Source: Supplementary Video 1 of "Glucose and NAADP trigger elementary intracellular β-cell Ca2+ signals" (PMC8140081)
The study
The authors image calcium just beneath the plasma membrane of cultured primary mouse pancreatic β-cells, using TIRF microscopy (illumination depth about 100 nm), and test how it responds to glucose and to NAADP-AM, a membrane-permeable form of the calcium-mobilising messenger NAADP.

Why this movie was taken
It records one β-cell cluster loaded with the calcium dye fluo-4 and given 100 nM NAADP-AM, 100x objective, 37 °C. For this type of experiment, cells were pre-treated with thapsigargin, which blocks calcium uptake into the endoplasmic reticulum, and put in calcium-free medium with EGTA just before recording (100 µM or 5 mM; which one here is not stated). Extracellular calcium is added back at the end. Single panel, pseudocoloured: warmer colours mean brighter fluorescence. Recorded at 3.3 Hz, playback sped up; no clock or scale bar is visible in the frames supplied, and the moments of addition are not marked in them.

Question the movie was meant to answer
Does sub-membrane calcium change after NAADP-AM without extracellular calcium, and if so where, how much and for how long; and what happens when calcium is returned?

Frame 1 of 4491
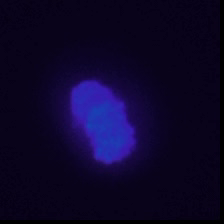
A small cluster of primary β-cells, probably two or three, is pressed against the coverslip, and fluo-4 reports free calcium in the thin layer of cytosol beneath the attached membrane. Normally, glucose metabolism raises ATP and closes K-ATP channels, and the depolarised membrane admits calcium through voltage-gated channels, triggering insulin granule exocytosis. NAADP offers another route: in other work it opens two-pore channels on endosomes and lysosomes. In some cells the endoplasmic reticulum amplifies that release, but in mouse β-cells thapsigargin made the NAADP-AM response larger and faster and bafilomycin prevented it, so there the reticulum seems to buffer acidic-store calcium instead (PMC4571866). Here esterases must first free NAADP from its AM form inside the cell. Thapsigargin stops SERCA refilling the reticulum, which leaks empty, and calcium-free medium with EGTA removes the supply for influx, so a rise now would point to another internal store, probably acidic organelles. Emptying the reticulum should also prime store-operated entry, which matters when calcium returns.

The cells appear to be at a low resting level: fluorescence is dim and fairly even, with no bright local spots or wave front. One end cell is slightly dimmer than the middle and opposite end, but fluo-4 is not ratiometric, so dye loading or closeness of membrane contact could explain this as well as calcium. One frame cannot show whether this baseline is steady.

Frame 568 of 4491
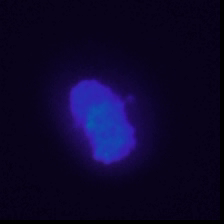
The β-cells hold sub-membrane calcium close to rest, with at most a slight, slow rise and no spike, wave or oscillation in the sampled frames. The middle cell brightens a little, most clearly along its margin beside the dimmer end cell, where a small patch is already faintly visible early on and is strongest at the end; the end cell barely changes. A patch that stays put this long is unlike a brief channel-release event. It could reflect a small sustained leak from a nearby store, but closer membrane contact or dye trapped in an organelle would look the same. Whether NAADP-AM is present yet is unknown, so this could equally be baseline drift.

The cluster's edge is also remodelling: a small bump on the middle cell's free side flattens, and by the end a faint spot lies just beyond it, probably a bleb or thin protrusion touching the glass. Such movement makes changing contact a real alternative to a calcium rise.

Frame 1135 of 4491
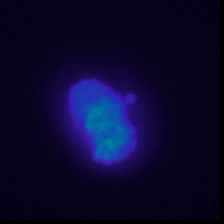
The β-cells are moving off rest: sub-membrane calcium rises slowly, and a run of brief local bursts now sits on top, nearly all in the middle cell. A weak one flickers at its margin beside the dimmer end cell near frame 665; clearer ones follow around 753, 777, 889, 945, 1073 and 1089, some filling half the cell. Most are sharp and complete and gone in the next available frame, eight later. Those near 665 and 945 appear as stripes, because one movie frame blends two moments.

Short, local bursts suggest clustered channels releasing calcium that buffers and membrane pumps quickly clear. With reticulum refilling blocked and influx limited, acidic stores opened by NAADP are a plausible source, but residual reticulum leak remains possible and the addition time is unknown. Their origins shift within the middle cell, fitting several nearby release sites, and the steady patch noted earlier lies among them. Small spots also brighten in the opposite end cell by the end, while the dimmer end cell lifts only slightly and fires no burst.

The protrusion is now a persistent rounded knob, probably a bleb; its brightening could reflect calcium or closer contact.

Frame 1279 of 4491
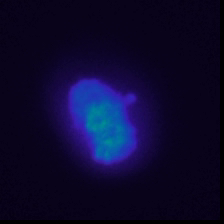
The β-cells now hold a modest, patchy calcium elevation beneath the membrane, without building to a cluster-wide wave, and the dimmer end cell shows its first clear local release. Near frame 1201 a small focus lights inside that cell, while the middle and opposite end cells hardly change; it is gone eight frames later. This cell therefore contains its own responsive store and working dye, although its overall level stays low. Faint striping there near 1185 may mark a weaker event.

A spot in the opposite end cell strengthens by 1161 and then subsides, yet stays visible in the same place. In the middle cell, the patches beside the dimmer end cell strengthen slightly and by the end partly surround a dimmer centre. Fixed patches that vary in strength would fit repeated or sustained release from anchored stores, with buffers and membrane pumps preventing spread. Acidic stores remain plausible, but a dye-excluding organelle or uneven membrane contact could also shape this pattern. The knob persists with little change.

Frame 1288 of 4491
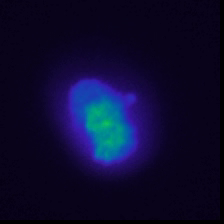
The middle and opposite end β-cells now raise sub-membrane calcium together, in a step much faster than the earlier creep: nine movie frames, or about 3 s if each is one recorded image. The rise is strongest in the middle cell, where a patch beside its dimmer centre becomes a bright focus near the opposite end cell and the surrounding cytosol lifts too. Release at a few sites is therefore probably outpacing buffers and membrane pumps, so calcium spreads between them. Acidic stores opened by NAADP fit, since refilling of the reticulum is blocked and calcium return should come much later, though residual reticulum release is not excluded.

The cluster's outline and the knob barely change, so altered membrane contact is a weaker explanation here. The dimmer end cell stays low. The two responders may be coupled by gap junctions, or be one cell; the dim cell may have released less calcium or carry less dye.

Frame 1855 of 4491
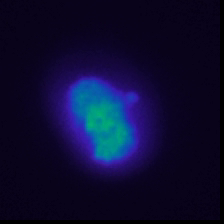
The β-cells keep releasing calcium in repeated bursts on a rising baseline. The joint rise at 1288 was a transient: most of it is gone by frame 1297. The same focus in the middle cell then lights again near 1425 to 1449 and near 1529, so this is a site that can release repeatedly. Other sites in the middle cell fire at other times: its patch beside the dimmer end cell near 1441, its half facing that cell and the knob near 1753, and its outer margin near 1761. The broadest burst, near 1809, lifts the middle and opposite end cells strongly and the dimmer end cell a little, then decays over some tens of frames. Different sites firing at different times fit scattered stores discharging separately, with the larger bursts recruiting several at once.

The dimmer end cell climbs gradually through this interval, most clearly after about 1500, without a visible wave crossing from its neighbour. Probably it has slow release of its own or receives signal through gap junctions. Its edge also spreads slightly, so closer contact may contribute.

If the medium is still calcium-free, and each movie frame is one recorded image, about 3 min of activity suggests a store not yet exhausted. Acidic organelles fit, but residual reticulum leak could support the baseline.

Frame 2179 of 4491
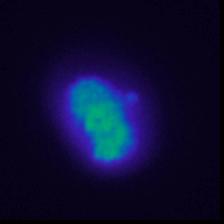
The dimmer end β-cell begins to burst on its own while the cluster holds a raised sub-membrane calcium level for about another 100 s, if each movie frame is one recorded image. Near frame 1873 a burst lights this cell's outer flank by the notch, and near 2025 a stronger one lights its far half; in both, the middle and opposite end cells stay almost level, and the burst has largely or fully cleared eight frames later. Separate origins within one cell, with no rise in the neighbours, favour local stores over a signal arriving through gap junctions. Faint spots at its outer margin near 2009 could be smaller release sites. Between bursts its baseline keeps climbing.

The middle cell is still active: a weak flare near 1905 and a clearer one near 1985 light its half facing the dimmer end cell and the knob, and both clear quickly. The middle and opposite end cells otherwise undulate slightly, sagging until about 2130 and then recovering together, without a visible wave.

Because membrane pumps continually export calcium, a plateau in calcium-free medium needs continuing release, probably from acidic stores, or weakened export. The middle cell's small dark centre stays put throughout, favouring a dye-excluding organelle or a contact gap over patterned release there.

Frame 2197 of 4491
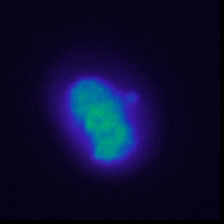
The opposite end β-cell gives back a small, brief calcium rise that was concentrated at its far tip, while the middle cell slips only slightly. The tip is brightest near frame 2177, lower by 2185 and back to its previous level by 2193. Export by membrane pumps and diffusion into deeper cytosol, out of the thin illuminated layer, therefore probably clear a minor pulse of release there. The fall stops well above rest, so something still sustains the plateau, with continued leak from acidic stores a candidate.

Part of the joint rise I described at 2179 was therefore this local transient, and the unequal decay weakens the idea that the middle and opposite end regions share one well-mixed cytosol. Coupled cells with separate release sites fit better, though the difference is small. The dimmer end cell, knob and outline barely change, so shifting contact is an unlikely cause.

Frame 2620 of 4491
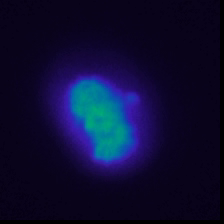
The formerly dim end β-cell becomes the main site of bursting while the cluster sustains its sub-membrane calcium plateau. Near frame 2201 its calcium jumps across almost the whole cell, with only a small rise in the middle cell; most of the jump is gone by 2209, but a tail fades over about another hundred frames. Smaller bursts follow inside it near 2409 and 2513, both cleared within eight frames or so. All three centre on the same part of the cell, where the focus near 1201 and the fixed spot visible between bursts also lie, so a fixed release site that can fire repeatedly, probably an acidic store, fits well. By 2620 this cell is close to the opposite end cell's level.

The middle cell is quieter, with one weak rise near 2361. All three regions dip slightly together around 2425 and recover over the following frames. Gap-junction coupling could align them, but a small focus drift would also dim everything together. The stable outline and dark centre argue against major contact changes. Release and export therefore remain nearly balanced between bursts, with no large cluster-wide rise to suggest that calcium has been returned.

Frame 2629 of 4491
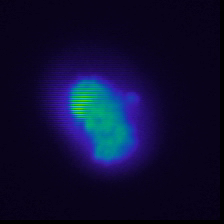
The formerly dim end cell fires its strongest burst of sub-membrane calcium so far. It is brightest along the cell's outer flank near the notch with the middle cell, where a smaller burst lit up near 1873, and it fades across the cell. The burst is absent at frame 2617 and at its height near 2625. Because it starts from a known site while the middle and opposite end cells stay almost level, clustered channels on a nearby store are a likelier source than a signal arriving from a neighbour. Acidic organelles remain the leading candidate; returned calcium would be expected to affect all the cells. Little calcium seems to cross into the middle cell, so any gap-junction spread is weak on this timescale.

The striping is confined to this cell and the glow around it, which supports a real brightness change, blended from two moments. The movie has therefore been resampled from the recording, and the durations I gave earlier, in seconds and minutes, are only approximate.

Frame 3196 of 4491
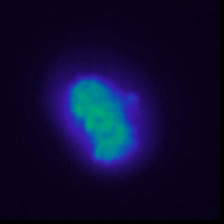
The formerly dim end β-cell keeps firing separate bursts on an otherwise steady plateau. The burst near 2625 loses most of its height by frame 2633, and the remaining tail fades by about 2700. New bursts light its far tip near 2777, the flank by the notch near 2849, and much of its outer half near 2937; each is gone or nearly gone eight frames later, and the middle and opposite end cells do not rise with them. The 2849 burst returns to the same flank as those near 1873 and 2625, so the notch holds a release site that can fire repeatedly. Weaker local rises in this cell near 3129 and 3169 suggest that activity is becoming smaller.

Such quick clearing shows that calcium extrusion, and diffusion into deeper cytosol, still work, which weakens the idea that failing export alone holds the baseline up. A slow, continuing release balanced by the pumps fits better, with acidic stores still the leading candidate, although residual reticulum leak would look similar. The middle cell, the earliest to burst, is now quiet. There is still no cluster-wide surge to suggest returned calcium entering through store-operated channels.

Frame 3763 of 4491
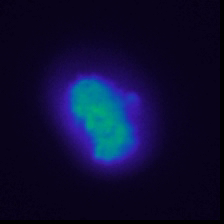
The β-cells stay on the raised sub-membrane calcium plateau, now with few bursts. One clear burst breaks it: near frame 3641 the formerly dim end cell lights toward its far tip, close to where it burst near 2025 and 2937, while the middle and opposite end cells stay level, and it is gone by 3649. That cell can therefore still discharge a local store, probably acidic, long after activity began, although bursts have become rarer than before about 2940. A depleting store, falling NAADP or channel desensitisation could each slow them, and the movie cannot separate these.

Faint striping over the opposite end cell's outer flank at 3385, and around the middle cell's dark centre near 3665, could mark weak, brief releases, but both are close to the frame-to-frame flicker. The baseline sags slightly by the end, within the same flicker, so release and export remain nearly balanced. The bright patches keep their places, and fixed contact or dye differences may explain much of that pattern. No cluster-wide surge yet suggests that returned calcium is entering.

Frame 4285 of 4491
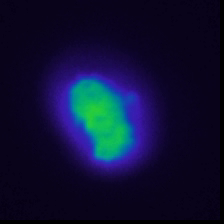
The β-cells leave the long plateau and raise sub-membrane calcium together, in a broad rise across all three regions. Before this, the middle and opposite end cells make one small joint rise near frame 4049 that fades by about 4113; it is modest and spares most of the end cell, so it looks more like another release than calcium entry. The cluster is still at plateau level at 4281 and clearly higher in the next available frame, within eight frames. The middle cell rises most, and the formerly dim end cell about as much as the opposite end cell.

A rise this broad, this late, probably marks the return of extracellular calcium. With the reticulum depleted, STIM proteins should have opened Orai channels, so calcium can enter through the plasma membrane; voltage-gated channels may contribute. Broad entry differs from the earlier scattered bursts, though a large synchronous store release is not excluded, because the addition is unmarked and any spread falls between available frames. The knob barely brightens, so it may exchange calcium slowly with the cells. Fine texture and outline are unchanged, making a focus shift an unlikely cause.

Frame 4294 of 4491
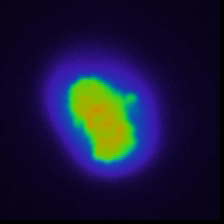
The β-cells take in calcium much faster now: within nine movie frames, sub-membrane fluo-4 far exceeds the long plateau and every earlier burst, in all three regions and by similar amounts. Such a steep, cluster-wide rise strengthens the case that extracellular calcium has returned and is entering across the plasma membrane, outpacing pumps and buffers. Store-operated Orai channels, primed by the emptied reticulum, are the likely route; voltage-gated channels could add to it, and this movie cannot separate them.

The formerly dim end cell and the knob rise strongly too, so my suggestion that the knob exchanges calcium slowly looks wrong; it probably remains connected to responsive cytosol. The brightest patches still ring the middle cell's dimmer centre, as before, so they probably reflect contact or dye distribution more than new entry sites. The outline and fine texture are stable, making focus drift a poor explanation. The glow around the cluster also grows, which may mean deeper cytosol is filling, although scattered light would contribute.

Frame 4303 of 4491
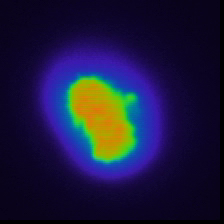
The β-cells are still taking in calcium faster than buffers and membrane pumps can remove it, and the formerly dim end cell now gains fastest. It starts this interval level with the opposite end cell, yet by about frame 4305 it has risen nearly twice as far as either neighbour and has caught up with the middle cell. Since all three began to rise together, this is a stronger or longer-lasting rise more than a delayed one. That cell may have more open entry channels, weaker early inactivation or slower export, or it may receive some calcium through gap junctions, although no wave crosses from the middle cell. Differences in dye could contribute, and fluo-4 nearing saturation in the neighbours could also narrow the gap.

The patch on its flank by the notch is among the brightest, but the whole cell lifts, so broad entry, probably through Orai, fits better than another local store burst. Striping across the cluster suggests two blended moments of a real rise, since the outline holds steady.

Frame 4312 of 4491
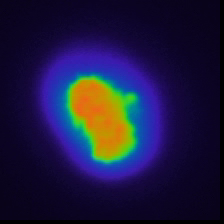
The formerly dim end cell keeps gaining sub-membrane calcium and is now the brightest of the three, while the middle and opposite end cells rise by about half as much. Calcium entry therefore still exceeds buffering and export in the end cell, but is probably nearing balance in its neighbours. Calcium-dependent inactivation of Orai and faster pumping could slow their rise, though fluo-4 approaching saturation would look similar.

Overtaking its neighbours argues against the idea that this cell is dim simply because it carries less dye; lower resting calcium and a stronger final response fit better. Passive flow through gap junctions could help it catch up, but would not by itself lift it above its neighbours, so it probably has substantial entry of its own, most likely store-operated. Differences in dye or membrane contact still prevent ranking the cells by true calcium. Its flank by the notch and its border with the middle cell are brightest, but these patches were already there, and the whole cell lifts around them. The knob and outline barely change.

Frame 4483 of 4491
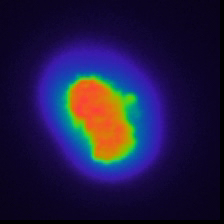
The β-cells now settle onto a high sub-membrane calcium plateau, with entry only slightly exceeding export. The formerly dim end cell makes most of its remaining gain by frame 4369, then nearly levels off. The middle and opposite end cells keep climbing, with a further small step between 4397 and 4455, and hold to 4483. My suggestion at 4312 that these neighbours were nearing balance was premature, and their later gain means fluo-4 there was not yet fully saturated.

No region visibly recovers toward the earlier plateau. With thapsigargin still blocking SERCA, the reticulum should stay empty, so STIM would keep Orai open and the incoming calcium could not be stored there. The membrane pumps, and probably mitochondria, must then offset the entry, although voltage-gated channels could also sustain it. The unchanged dark centre and outline argue against shifting contact. The size of this plateau reflects calcium entry, and does not itself measure NAADP-evoked release.

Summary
These β-cells balance calcium entering the thin cytosol beneath the membrane, from stores or from outside, against buffering and export by membrane pumps. The movie is resampled from the recording, so I give frame numbers. Fluo-4 stays near rest until about frame 568, then the baseline creeps up. Brief bursts, mostly gone or much reduced eight frames later, begin in the middle cell (weakly at 665, clearly from 753) and recur there until about 1985. The larger ones near 1288 and 1809 also lift the opposite end cell. The formerly dim end cell shows a first focus near 1201, climbs gradually, and fires its own bursts near 1873, 2025, 2201, 2409, 2513, 2625, 2777, 2849, 2937 and 3641. A raised plateau, probably fed by slow release with acidic stores the leading candidate, lasts to 4281. All regions then rise together and surge by about 4297, probably as returned calcium enters through store-operated Orai channels. The formerly dim cell overtakes its neighbours by 4312, and a high plateau holds to 4483.

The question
The movie answers this partly. If the medium stayed calcium-free until about 4281, sub-membrane calcium did rise: as brief local bursts at several recurring sites (777, 1753, 2025, 2625), and as a modest plateau lasting some two thousand frames. If each frame were one recorded image, most bursts would last under about 5 s. Fluo-4 is not calibrated, so sizes are only relative. Later, all regions rise far higher (4285 to 4483), as expected when calcium returns. In other work, thapsigargin-treated mouse β-cells in calcium-free medium responded to NAADP-AM, and bafilomycin or Ned-19 blocked this (PMC4571866), which supports acidic stores. Here neither addition is marked, and there is no vehicle control or blocker, so the movie cannot assign the rise to NAADP, exclude residual reticulum leak, or identify the entry channel. Thapsigargin alone could prime the final surge; in several cell lines a higher NAADP-AM dose reduces store-operated entry (PMC13462750), so its size does not measure NAADP action.

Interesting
First, bursting shifts from the middle cell, before about 2000, to the formerly dim end cell, and becomes rare after about 2940. Stores may empty at different rates, or NAADP may reach its target later in one cell. The order is clear; the cause is a guess. Repeating the recording with bafilomycin, and a lysosomal calcium sensor, would test it.

Second, the end cell's bursts recur at a few places, including its flank by the notch (1873, 2625, 2849), while its neighbours barely change. Fixed release sites and weak or strongly buffered gap-junction spread would explain this. I am fairly sure of the confinement, less of the reason. Lysosome imaging with two-pore channel block would test the source; local calcium uncaging would test the spread.

Third, the same cell starts dimmest yet becomes brightest after calcium returns (1288, 4312), rising with its neighbours but further. It may start with lower calcium and have stronger store-operated entry; dye and contact differ, so the cause is uncertain. A ratiometric indicator, with Orai block, would test it. A knob beside the middle cell, persisting from about 568 and brightening with the surge, is probably a bleb still joined to the cytosol.

